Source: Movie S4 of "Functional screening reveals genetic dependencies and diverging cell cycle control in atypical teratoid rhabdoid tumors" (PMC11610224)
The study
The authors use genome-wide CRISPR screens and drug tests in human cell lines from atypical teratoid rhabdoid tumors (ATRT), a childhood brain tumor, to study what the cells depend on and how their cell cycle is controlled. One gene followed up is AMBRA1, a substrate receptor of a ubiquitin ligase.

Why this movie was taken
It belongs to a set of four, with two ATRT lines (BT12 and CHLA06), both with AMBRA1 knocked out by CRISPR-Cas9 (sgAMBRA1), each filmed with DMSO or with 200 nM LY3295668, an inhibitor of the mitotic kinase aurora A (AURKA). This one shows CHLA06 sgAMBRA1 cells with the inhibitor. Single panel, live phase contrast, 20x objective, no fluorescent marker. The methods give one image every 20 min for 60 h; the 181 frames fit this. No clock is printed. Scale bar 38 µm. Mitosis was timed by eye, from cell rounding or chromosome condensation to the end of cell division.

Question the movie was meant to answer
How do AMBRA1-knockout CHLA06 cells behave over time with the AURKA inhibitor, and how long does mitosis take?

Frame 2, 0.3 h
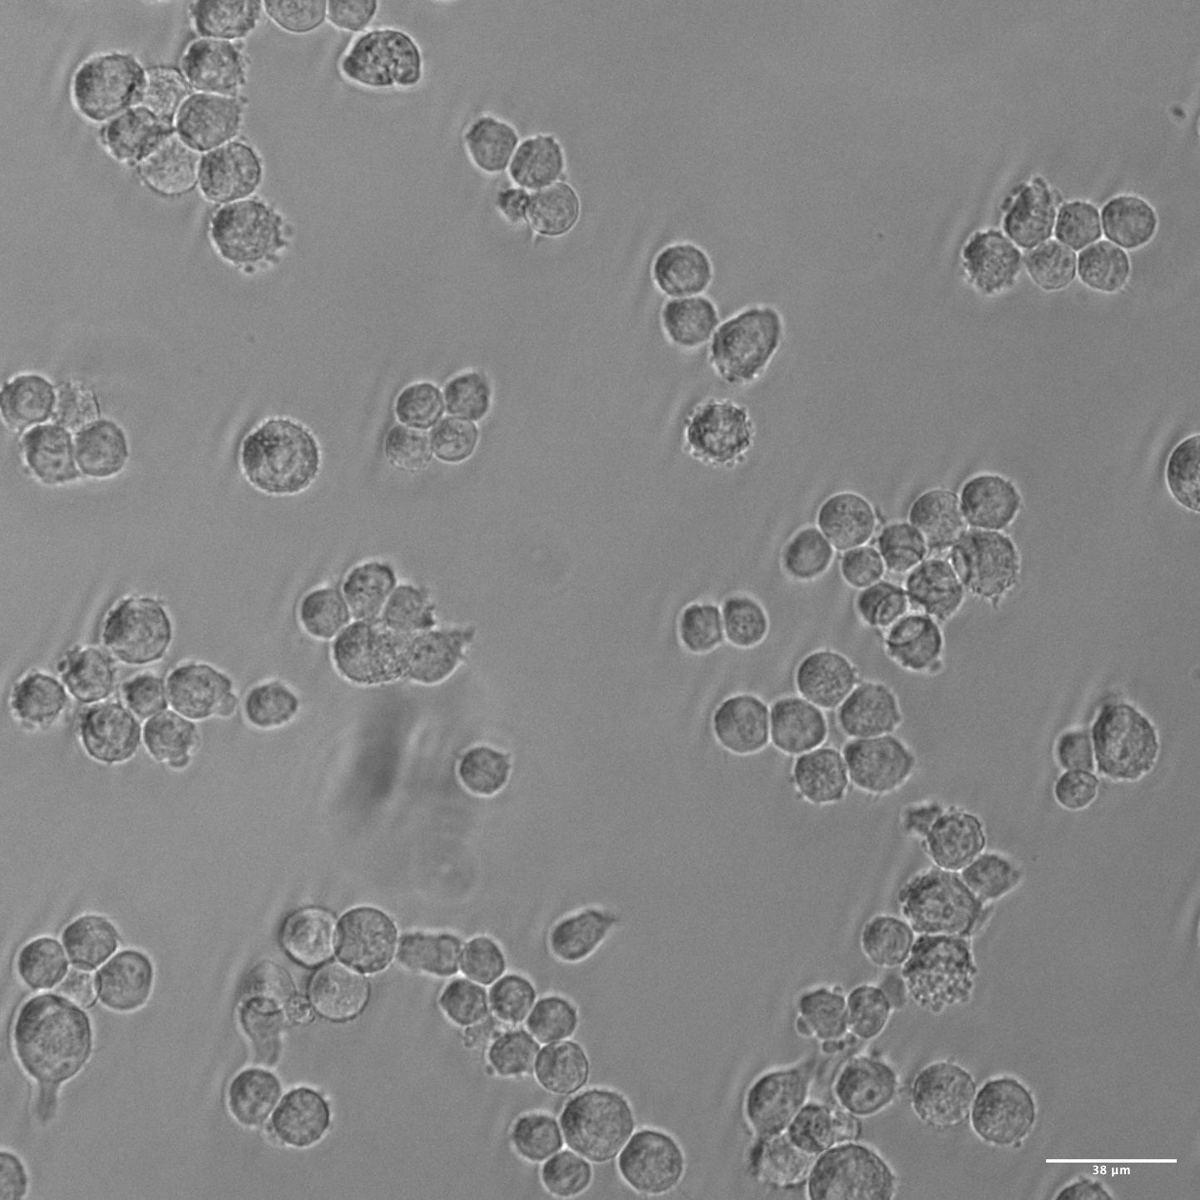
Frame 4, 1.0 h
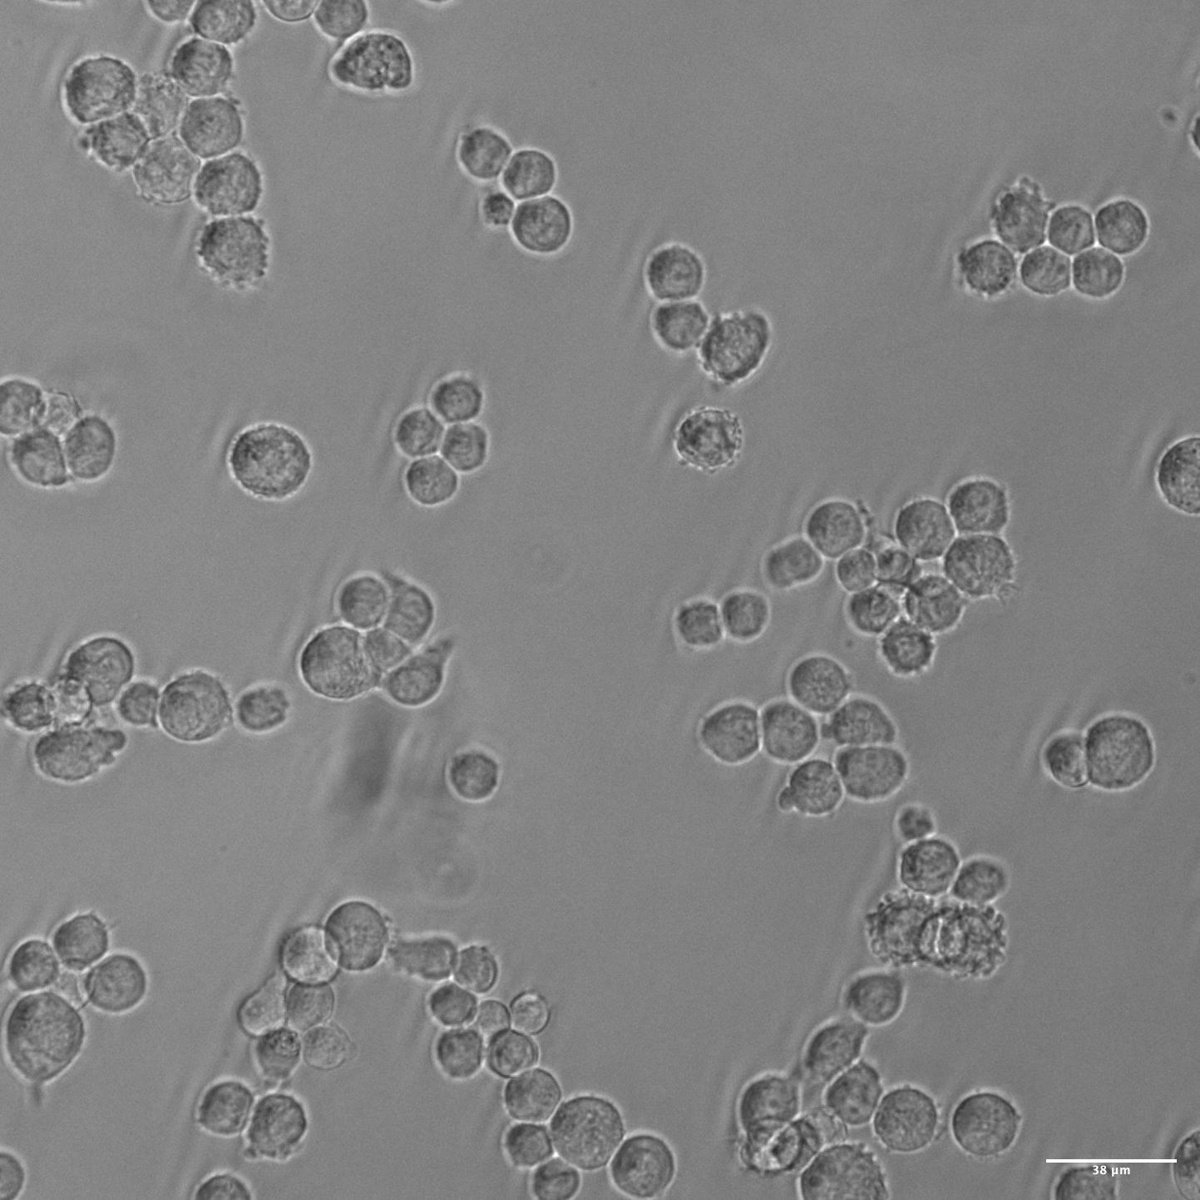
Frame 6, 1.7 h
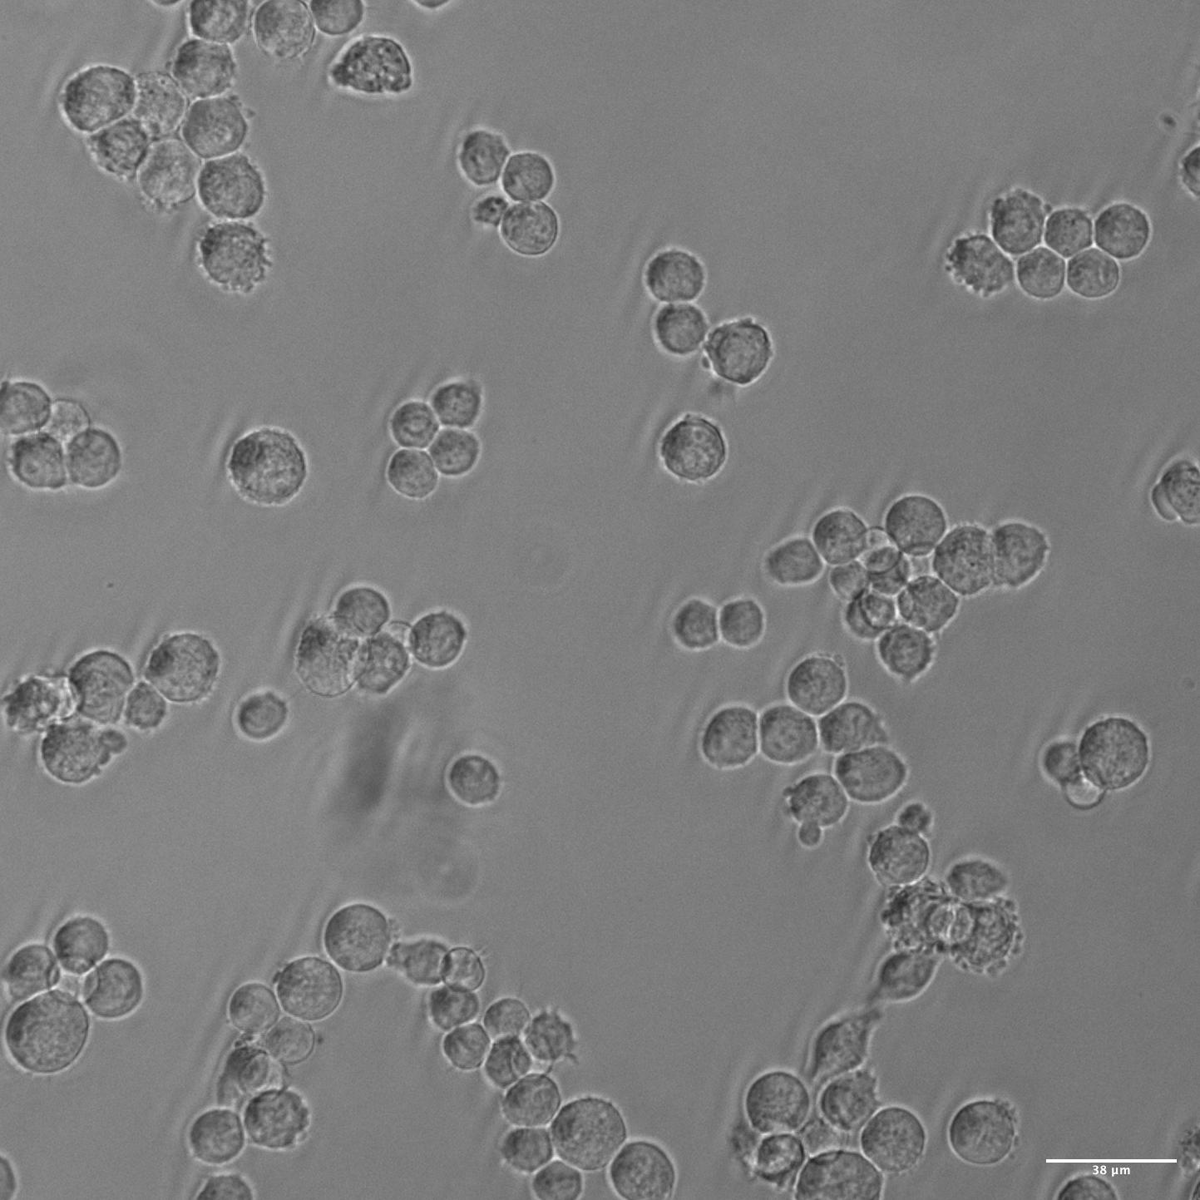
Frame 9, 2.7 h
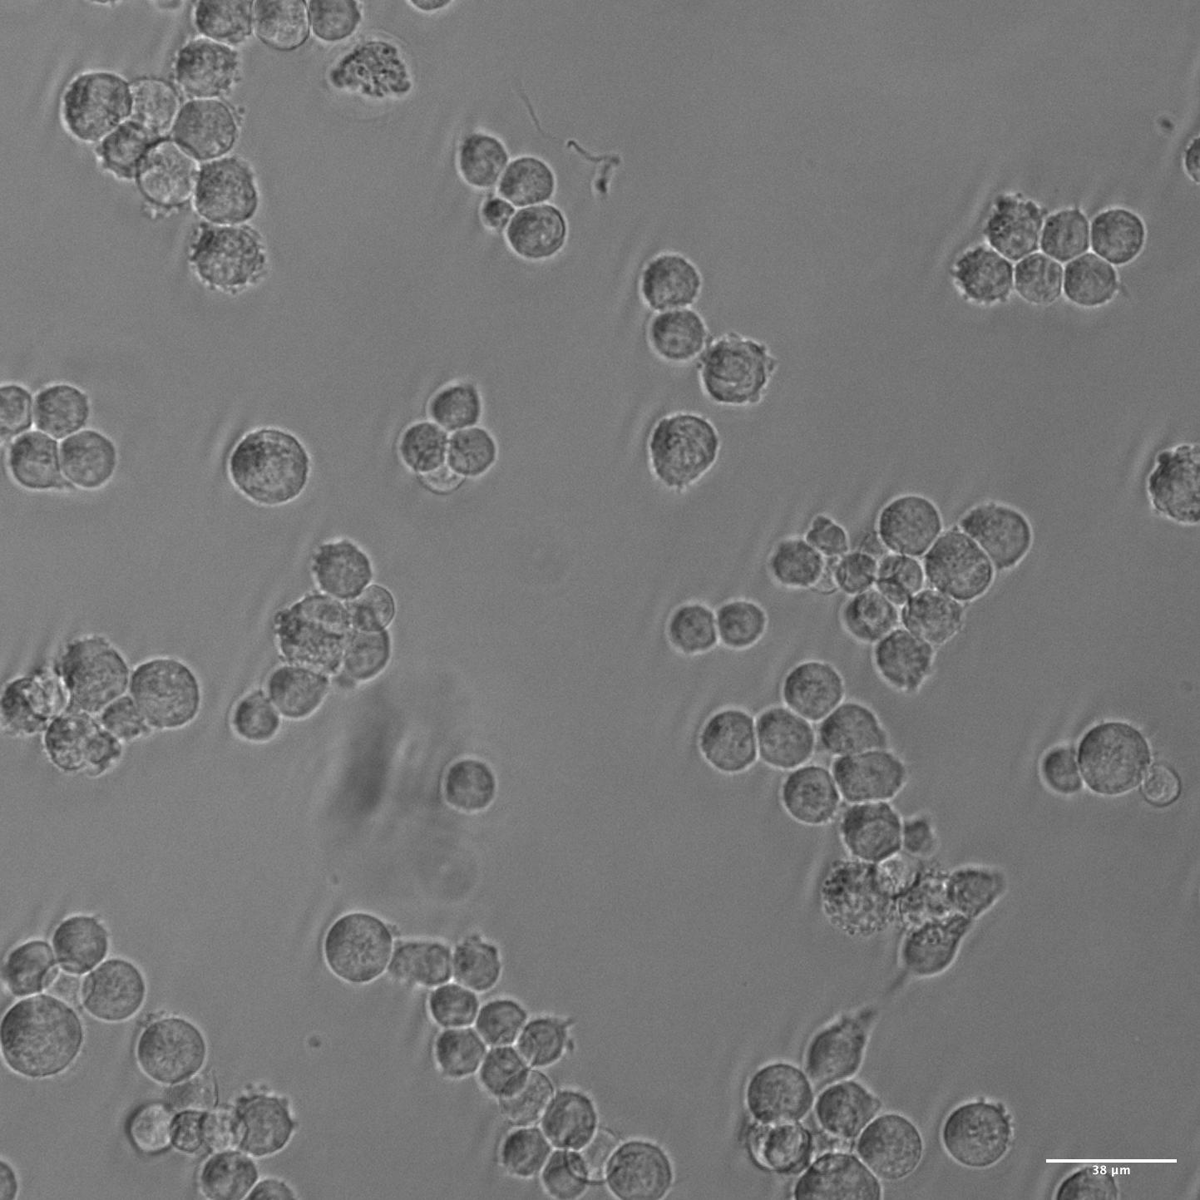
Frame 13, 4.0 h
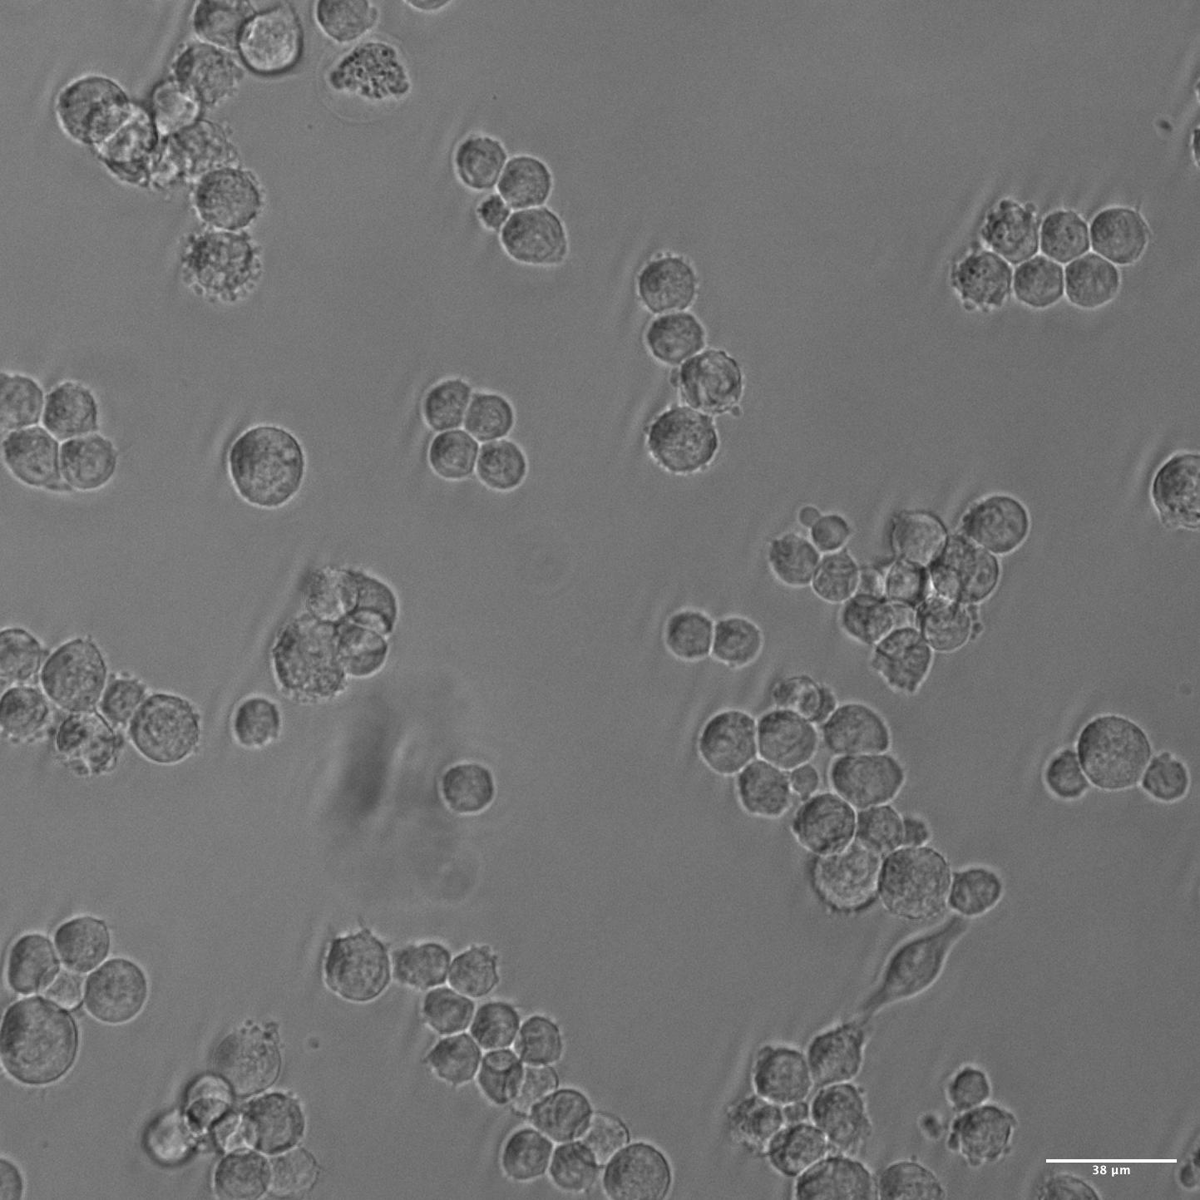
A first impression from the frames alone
Two isolated cells persist for about 37-41 h, then die by different routes without any visible mitosis. The small cell stays almost in one place from the start. In the close-ups it widens from roughly 14-15 µm to perhaps 18-20 µm near 32 h, looks smaller and denser near 39 h, then becomes pale and granular by 41.7 h without beading. The solitary cell of about 23 µm stays round and undivided, then beads within an hour at 37-38 h. Neither shows a clear smooth, nucleus-free stage followed by lobing. If that holds at every frame, some death under the inhibitor does not directly follow a failed mitosis seen in the film. Possible causes are a mitosis before filming, replication stress linked to AMBRA1 loss, an interphase effect of the drug, or poor survival of isolated cells.

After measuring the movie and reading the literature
One "non-dividing" cell probably died after mitotic arrest
Frame by frame, the small isolated cell grows for about 30 hours, appears to enter mitosis, gets stuck and dies, as expected when aurora A is blocked; only the large cell dies with no mitosis seen on film, and that single case cannot show a new way of dying.

The first reader proposed that two isolated cells die under the aurora A inhibitor without visible mitosis. Every-frame tracking keeps this for one of the two. What cannot be tested comes first: there is no DNA marker, no film before the drug movie begins and no count of isolated deaths in DMSO, so the cause of either death stays open.

The small cell grows steadily from 13.9 to 18.2 µm over about 30 h, doubling its volume. At frame 92 (30.3 h) it becomes round and smooth and loses its nuclear outline. It swells by 24%, against at most 12.5% in any earlier window of its own growth. A dark ring sits at its centre from frame 99 to 106. It does not divide, shrinks to less than half its peak volume and ruptures at 41.3 h. This falls largely between the stills the reader had. The simplest reading, about 85% likely, is mitotic entry, arrest and death. Swelling marked mitosis in both control cells, one a neighbour that fails to divide and one a DMSO cell that divides, and 10-20% swelling is published (PMC6534395).

Some measurements go against this. The ring does not appear in either control, so calling it chromosomes is inference. Texture dips also occur in interphase and missed the DMSO mitosis. Exit from mitosis shortly before death is possible.

The large cell fits the description. It stays at 21.9 ± 0.2 µm for 36.7 h without division and with swelling below 7%, then beads from 37.0 h. Probably it was a non-cycling interphase cell, but an arrest or failed mitosis that began before filming is not excluded. Its size proves nothing, since larger single-nucleus cells exist in DMSO. The other large cell followed, at the right edge, survives.

Of four cells followed, two entered mitosis, failed and died; one died without a mitosis on film; one survived. Death shape does not separate causes: one neighbour beads and then ruptures after a failed mitosis.

Fig. 8B plots the M-phase delay, with values to about 11 h; Methods time only to completed division; Fig. S9 adds nothing on death. The nearest opened paper, PMC4171625, describes long prometaphase and failed division under another aurora A inhibitor, with little death; PMC8345130 reports arrest and apoptosis with this drug.

So half of the observation is wrong and ordinary; the other half is one real but uninformative cell. Replication stress and direct interphase killing are untested.

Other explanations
1. Small cell never entered mitosis; swelling and ring are an early dying change (about 12%). For: death follows within 11 h and the ring has no control. Against: swelling beyond anything in its own growth phase, perfect rounding and loss of the nuclear outline, as in 2 of 2 controls.

2. Large cell was already in mitotic arrest at the start and stayed for 37 h (about 10%). For: round, does not grow, and mitotic arrest stops growth (PMC6534395); the swelling test cannot see an entry before filming. Against: ruffled edge early, intermittent nucleus-like disc, far longer than any Fig. 8B value.

3. Large cell comes from a failed mitosis before filming (about 40%; overlaps with the best explanation). For: volume about 1.3 times that of the swollen small cell. Against: large cells exist in DMSO; the time between drug and frame 1 was not found in Methods.

4. Direct interphase killing by the drug, or replication stress from AMBRA1 loss (about 5%). For: only the absence of a seen mitosis. Against: 1 cell; the other large cell followed survives 60 h in the drug. Untested.

5. Poor survival of isolated cells, or culture stress (about 15%). For: the cell is alone. Against: 1 isolated DMSO cell lives undivided for at least 16 h, which is shorter than 37 h. Not excluded.

6. Different death shape means different cause. Not supported: 1 neighbour shows both after a failed mitosis, beading at frames 61-62 and rupture at 69-70.

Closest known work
Nearest opened: PMC4171625, live imaging of U2OS cells with the aurora A inhibitor MLN8237. Same: long prometaphase, failed division, blebbing at exit, large or multinucleated cells impaired in re-dividing. Differs: other drug and line, and death stays below 3%. Left as new: only single-cell histories in CHLA06 sgAMBRA1 cells ending in death, and 1 cell dying without a mitosis on film.

PMC8345130 (opened): LY3295668 in Merkel cell carcinoma lines. Same drug, G2-M arrest and apoptosis; bulk assays, no single-cell history. It cites Du et al. 2019, titled as showing "dominant mitotic arrest, apoptosis" (title only seen).

PMC6534395 (opened): mitotic swelling of 10-20%, and arrest stops growth. Same swelling as the small cell; differs in cell type (mainly L1210) and arrest drugs.

PMC5008013 (abstract only): death in mitosis or in the following interphase after mitotic perturbation.

PMC11084142 (abstract only): a microtubule drug that kills preferentially in interphase; different target and cells.

PMC9370377 (title and opening only): response of an ATRT to alisertib; clinical case.

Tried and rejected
First tracking had swapped coordinates and is discarded; early crops were off-centre. Texture is dropped as a mitosis test: it missed the DMSO mitosis and dips in interphase. The ring score found no control case, so the ring is kept as a description only. Swelling found both controls and is the measure relied on; the DMSO control rests on 10 windows only. The contour fails on the small cell from frame 126 and on the neighbour in frame 5 and from frame 36; those values are not used. Straight lines inside the large cell (frames 33-46, 65) might be several nuclei or the edge of a clear cap; undecided. A full census of deaths was not done, because clustered cells overlap.

